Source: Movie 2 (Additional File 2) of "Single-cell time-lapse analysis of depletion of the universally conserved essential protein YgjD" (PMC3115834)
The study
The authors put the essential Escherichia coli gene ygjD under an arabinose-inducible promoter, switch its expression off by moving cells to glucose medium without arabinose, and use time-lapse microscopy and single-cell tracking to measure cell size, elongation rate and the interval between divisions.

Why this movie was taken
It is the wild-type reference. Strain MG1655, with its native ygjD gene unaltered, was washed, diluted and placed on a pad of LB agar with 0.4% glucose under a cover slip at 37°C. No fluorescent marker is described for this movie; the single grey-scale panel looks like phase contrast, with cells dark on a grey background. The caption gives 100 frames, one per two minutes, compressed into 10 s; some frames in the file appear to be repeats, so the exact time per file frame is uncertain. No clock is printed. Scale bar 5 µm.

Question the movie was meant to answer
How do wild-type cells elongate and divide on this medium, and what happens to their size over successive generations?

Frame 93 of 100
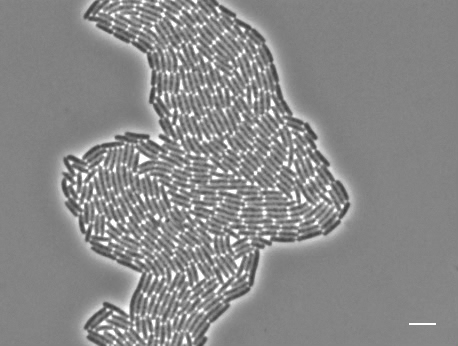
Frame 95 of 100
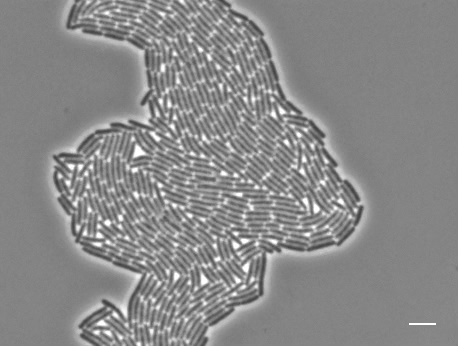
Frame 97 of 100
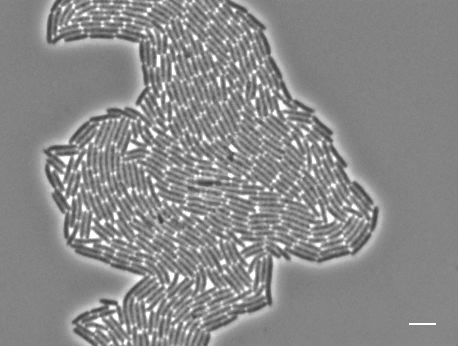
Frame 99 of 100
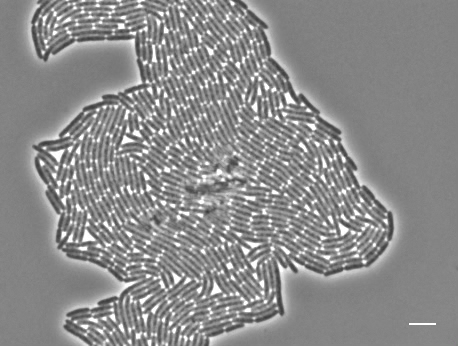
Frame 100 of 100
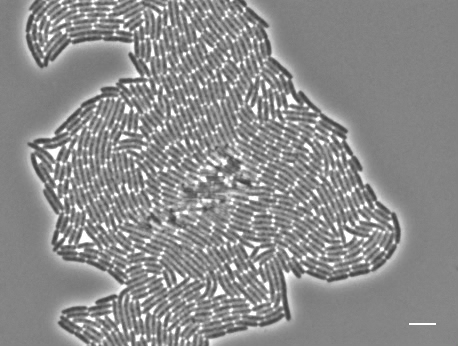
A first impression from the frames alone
Cells leave the plane at three separate sites that lie roughly on one line. By frame 97 three distinct dark sites are present: the first in the fan's interior near the waist, a rod-sized one in the waist files, and a small one toward the upper body. They lie close to a straight oblique band about 17 µm long, and the patches at frames 99-100 fill in along the same band. The rods between the second and third sites run roughly across the band. Inference: the layer may be failing as a buckling ridge across the main compression axis, not as one random pop-up at the pressure maximum. Three points can fall near a line by chance. Lysis is unlikely because the cells darken.

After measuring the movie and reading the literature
Crowded bacterial colony pops up at several spots
In one crowded colony of normal E. coli, cells near the deepest interior appear to lift out of the flat layer at three spots one after another; the spots and the patches that grow from them form a loose band, but one colony cannot show whether that band is a buckling ridge.

Height and stress cannot be measured in this movie, and only one colony has three sites. The reader's ridge is therefore untested, and the one proxy I could run went mostly against it.

A flat E. coli colony growing between agar and glass pushes on itself until interior cells escape the plane. Here, three dark sites appear and spread. At frame 97 they are the three strongest of 617 cell-core minima; the two weaker hits are edge rods. They come in turn: a speck at frames 92-93, the middle site at 96, the upper at 97, a fourth at 98. Lifting is inferred from darkening and overlap.

The three sites span 17.2 um with the middle one 0.8 um off the line. Random interior triplets are as straight about one time in ten. Later evidence is mixed. In a depth-limited screen chosen after the fact, 6 dark blobs at frame 100 form a band at 31 deg, tighter than random deep cells (P = 0.02 by shape, 0.007 by width), which counts against pure chance; yet these blobs grow from earlier seeds and are not independent. A looser screen shows no band. Two of 4 later features are 4.6 um off the line.

Two of 3 sites are deeper than 95% of interior cells; the first to appear is only at the 76th percentile. The deepest zone is elongated at 40-44 deg in frames 92-97, like the line, but nearly round by frame 100, and depth alone did not favour that direction in random draws. Colony shape may help place the lifts; it is not shown to align them.

Before the lifts, tissue extends across the proposed line at 2 of 3 sites, and shortens clearly at only 1, in a direction predicting a ridge near 177 deg rather than 41. Strain rate is not stress, so a ridge remains possible. No persistent director defect lies close to any of the 3 sites.

Of 5 other movies, 1 (chloramphenicol) shows an interior patch formed from two specks, 3 show none and 1 was not scored. None can test a line.

All figures showing this experiment (1C, 2B, 3B/D, S2A) plot cell counts, sizes, rates or lineages and no positions. The nearest paper, PMC6180060, reports dark spots in the colony middle as buckling. What is left as new is a loose, staggered band in one colony.

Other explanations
1. One buckling ridge across the main compression axis, the reader's inference (about 10%). Tests needed: stress axis, height, many colonies; none can be run here. For: rods across the line at 2 of 3 sites; band still elongated at frame 100 (P = 0.02 and 0.007). If stress is highest along growing rods (an inference; PMC9653230, a check, finds this in strongly aligned simulated rods), the ridge stays possible. Against, by the only proxy run: mean strain rate (frame pairs 90-96) has its greatest extension at 130, 177 and 148 deg, i.e. across the line at 2 of 3 sites; clear shortening only at 1 of 3 (site 2, -0.009 per frame on average, -0.029 at 96-97), perpendicular to its rods, predicting a ridge near 177 deg, not 41. Sites are staggered over about 4-5 frames, not simultaneous. Off-line features by frame 98.
2. Chance arrangement of independent interior lifts (overlaps the main explanation). For: P about 0.1 for the three sites. Against: a check at frame 100.
3. Topological defects seed the lifts (about 5%). 0 of 3 sites has a persistent defect close by; nearest persistent ones are near (142,158), (146,178) and (234-242,242-254). Map smoothed at 7-10 px, so tight pairs could be missed.
4. Lysis or debris (about 3%). Against: cells darken, features spread for 3-7 frames, rods overlap.
5. Focus artefact (about 2%). Frame 95 is softer, but darkening is local and persists in sharp frames 96-100.
6. Particle or pad flaw under site 1: untested.

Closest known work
Nearest: PMC6180060 (opened). E. coli monolayers under agarose; the colony middle turns phase dark as 'dark spots', read as buckling into the third dimension, at up to about 1000 cells and about 50 um or more; onset within about 0.2R, with excess -1/2 defects near it. Same: phase-dark interior spots at similar size. Differs: analysis stops at buckling; no arrangement of sites in the passages read; we found no defects near the sites. Left as new: only the staggered, loosely banded arrangement of three sites in one colony.
PMC4208374 (opened): E. coli planar-to-bulk transition, confocal, first invasion at normalised distance about 0.2, explained by forces alone. Differs: records the first escape, in round colonies.
PMC9653230 (opened): simulated confined rods, stress anisotropy and buckling; not a map of out-of-plane sites.
PMC12106844 (opened): larger E. coli colonies, interior verticalisation from buckling.
PMC11416667 (opened): monolayers only; cites You, Pearce and Giomi 2019 on the mono- to multilayer transition, which I did not read.
PMC11754464, PMC8599862 (abstracts only): layer formation in Myxococcus; reorientation in Vibrio biofilms.

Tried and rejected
First dark-site screen (2 px blur) missed the visible sites and was discarded; the 1.3 px screen recovered all three at frame 97. It missed the chloramphenicol site, so absences elsewhere rest on viewing; a deep-cell variant recovered it at frames 96, 99 and 100. Loose blob screen mixes lifts with shallow specks. The depth-limited screen was chosen after seeing a check, so its P values are exploratory; eight P values were read and none corrected. Loss of in-plane area growth before the lift: not found, divergence at the sites 0.052-0.079 per frame against field medians 0.059-0.072, with 45 px windows that may smooth it out and no positive control. Defect seeding: not found. Depth is approximate at frames 97-100 because the colony runs off the picture.

